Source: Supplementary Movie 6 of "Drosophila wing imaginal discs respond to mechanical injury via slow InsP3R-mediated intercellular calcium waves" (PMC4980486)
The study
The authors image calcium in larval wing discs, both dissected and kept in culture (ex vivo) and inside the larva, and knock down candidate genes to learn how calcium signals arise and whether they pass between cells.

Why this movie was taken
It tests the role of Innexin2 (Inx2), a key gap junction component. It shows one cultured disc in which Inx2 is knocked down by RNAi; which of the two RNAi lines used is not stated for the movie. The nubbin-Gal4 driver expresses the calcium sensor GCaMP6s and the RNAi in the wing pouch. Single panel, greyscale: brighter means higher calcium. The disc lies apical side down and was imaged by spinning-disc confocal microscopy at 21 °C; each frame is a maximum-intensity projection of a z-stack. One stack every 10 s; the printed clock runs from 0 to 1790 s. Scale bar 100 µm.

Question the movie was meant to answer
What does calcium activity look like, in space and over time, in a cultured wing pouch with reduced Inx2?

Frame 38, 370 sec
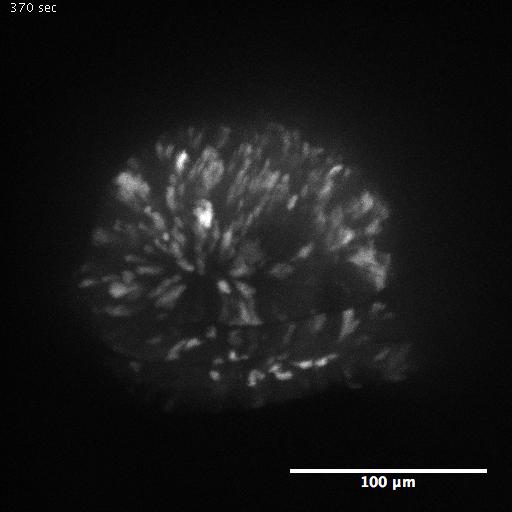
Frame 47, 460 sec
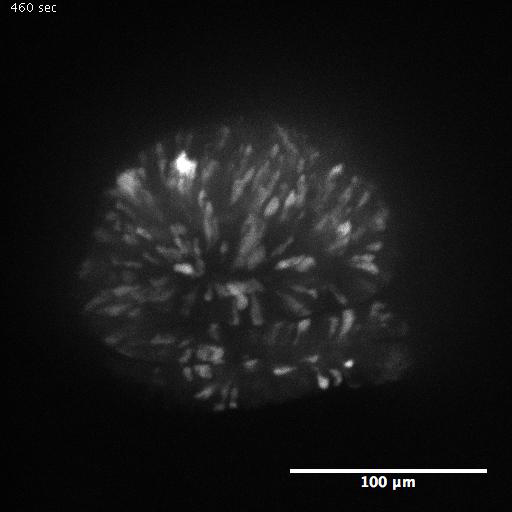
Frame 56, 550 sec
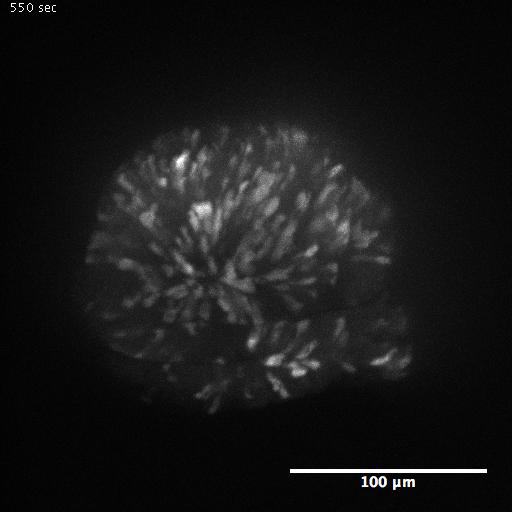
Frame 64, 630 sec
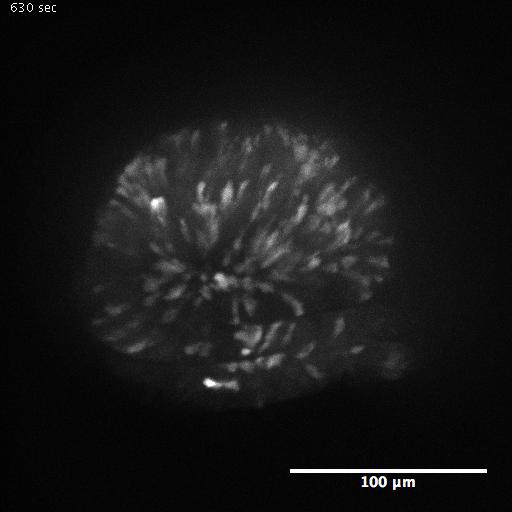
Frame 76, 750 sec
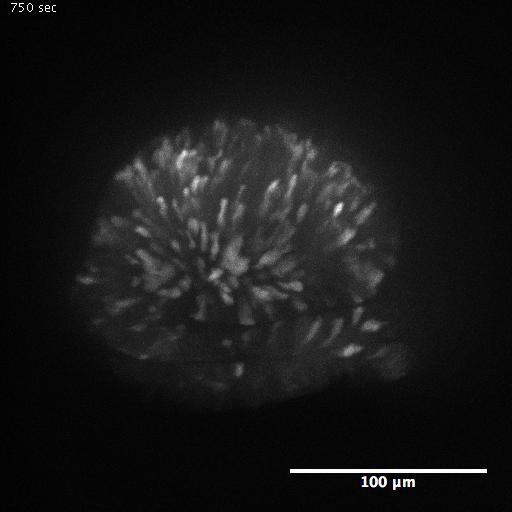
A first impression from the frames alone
One edge site returns to very high calcium again and again but never launches a wave. Frames: the site is intense from about 300 to 550 s, again around 750-840 s and at 1520-1670 s, with cells within about 10 µm firing in between. Its first rise lasts about 250 s, much longer than most events, and gains at most a few cells. Knowledge: rare cells with raised phospholipase C activity have been proposed to initiate waves in coupled discs. Inference: this could be an initiator group whose output is trapped when Inx2 is reduced. Damage, dying cells or stronger sensor expression are alternatives. This item was partly found in the earlier summary.

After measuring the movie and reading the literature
One bright recurring calcium patch, not unique
In one fly wing disc with weakened cell-to-cell channels, a patch of three to four cells became the brightest measured in the pouch and fired again later without a spreading wave, but 101 of 165 other spots also fired at least three times, and whether the patch could start waves was not tested.

What cannot be tested comes first. This is one site in one disc, there is no second Inx2 RNAi movie, and no wave was filmed before knockdown. There is no PLC, IP3, membrane or damage marker. So the proposal that the patch is a trapped wave initiator remains open.

The pixels support most of the description. From about 300 s one elongated bright body appears; about 100 s later a second one fires nearby, then one between them, then one below. The patch saturates at about 460-520 s and is dark by about 600 s. The first stays high for 260-270 s and the others for 140-190 s, so the long event is partly one long cell and partly a relay. It fires again at 750-850 s with similar shape, and later bouts use changing neighbours. At none of six onsets did signal spread out through the surrounding rings.

Recurrence is ordinary here. Of 165 non-overlapping disks elsewhere, 101 fire at least three times, 79 have a bout of at least 180 s, and 67 have both. Amplitude is not ordinary: none reaches the site's raw maximum and three its peak-to-low ratio. Its baseline is also high, however, and baseline predicts maximum (rho 0.80). Without the first event, its relative peak is at the 80th percentile.

Some places do stay more active than others. Activity in 10-min thirds correlates after removing floor, segment size and broad position (partial rho 0.23-0.37), so this is not only haze. But only one site segment, at one of two thresholds, is among the six that stay in the top tenth; an earlier uncorrected count had favoured the site more.

Other movies are mixed. In the inx2 mutant clone 118 of 285 overlapping ROIs fire at least three times, but none for 180 s or more, which speaks against long events being general to Inx2 loss. SERCA RNAi shows almost no repeats. In wild type, two of two starts examined arise from the same sub-region.

The source paper reports sparkles in single cells or small groups, 'seemingly randomly', with spread over one to three cells. Fig. 2g shows a bright spot at the upper left. It does not report recurrence in what I read. PMC5317010 reports repeated wave origins in coupled discs and PMC8601605 models high-PLC initiators.

My reading (inference, about 70%) is a strong but ordinary sparkle group with a high baseline. Damaged cells (about 12%) and a trapped initiator (about 10%) are not excluded. Mapping wave origins and then blocking coupling acutely in the same disc would decide.

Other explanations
1. Trapped initiator group with high PLC: about 10%. For: place-persistence survives covariates; waves in one disc often start near the same place; high-PLC initiator cells proposed in PMC8601605. Against: the deciding test (wave origin in a coupled disc, then acute block, with a PLC or IP3 reporter) cannot be run here; no regular period; after covariates only one site segment, (190,167), is among the 6 segments in the top tenth in all three thirds at the higher threshold and none at the lower (0.68 expected), so other places are more consistent.
2. Damaged, stressed or extruding cells: about 12%. For: the paper ties sparkles to injury and culture; a saturating long event; long bouts absent in the clone movie. Against: returns to low at about 640 s and re-fires with similar shape. No damage marker, so not testable.
3. More sensor or favourable depth in the projection as sole cause: about 5%; it surely contributes to raw brightness but cannot create the events, since max/low is at the 99th percentile. No second fluorophore, so not testable directly.
4. Movement, focus or bleaching: under 3%; small shifts, neighbouring rings do not change in step.

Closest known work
Nearest: PMC4980486 (opened, source). Same: sparkles in single cells or small groups with 1-3 cell spread. Left as new: only that the sparkles are not placed evenly, with some places, this site among them, more active over 30 min in 1 disc.
PMC8601605 (passages opened): model with high-PLC initiator and standby cells; carbenoxolone produces local spikes. Same: local firing under gap junction block, initiator idea. Differs: initiators assigned at random in simulation, drug not RNAi; the passages read do not show a recurring site under Inx2 RNAi.
PMC5317010 (opened): waves in one disc often initiate near one location that varies between discs; carbenoxolone stops oscillations; random short-range spikes without fly extract. Same: recurrent origins. Differs: coupled discs, no Inx2 knockdown in the parts read.
PMC5256874 (abstract only, not opened): Inx2 and calcium flux in ovary.

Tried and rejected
Segmentation failed once, rerun as a check. Circular time-shuffle: site p<0.0025, but 96% of neighbourhoods also passed for peak, because fragments of one cell share a signal; rejected as evidence that the site is special. First persistence count, 9 segments against 0.7 expected including two site segments, shrank to 6 after covariates with one or no site segment. Space-time components depended on threshold and merged cells (up to 7707 µm2). Bout counts of a check use other thresholds, and its clone mask included wave-crossed tissue; replaced by the clone-only count of a check. Wild-type wave origin judged by eye.

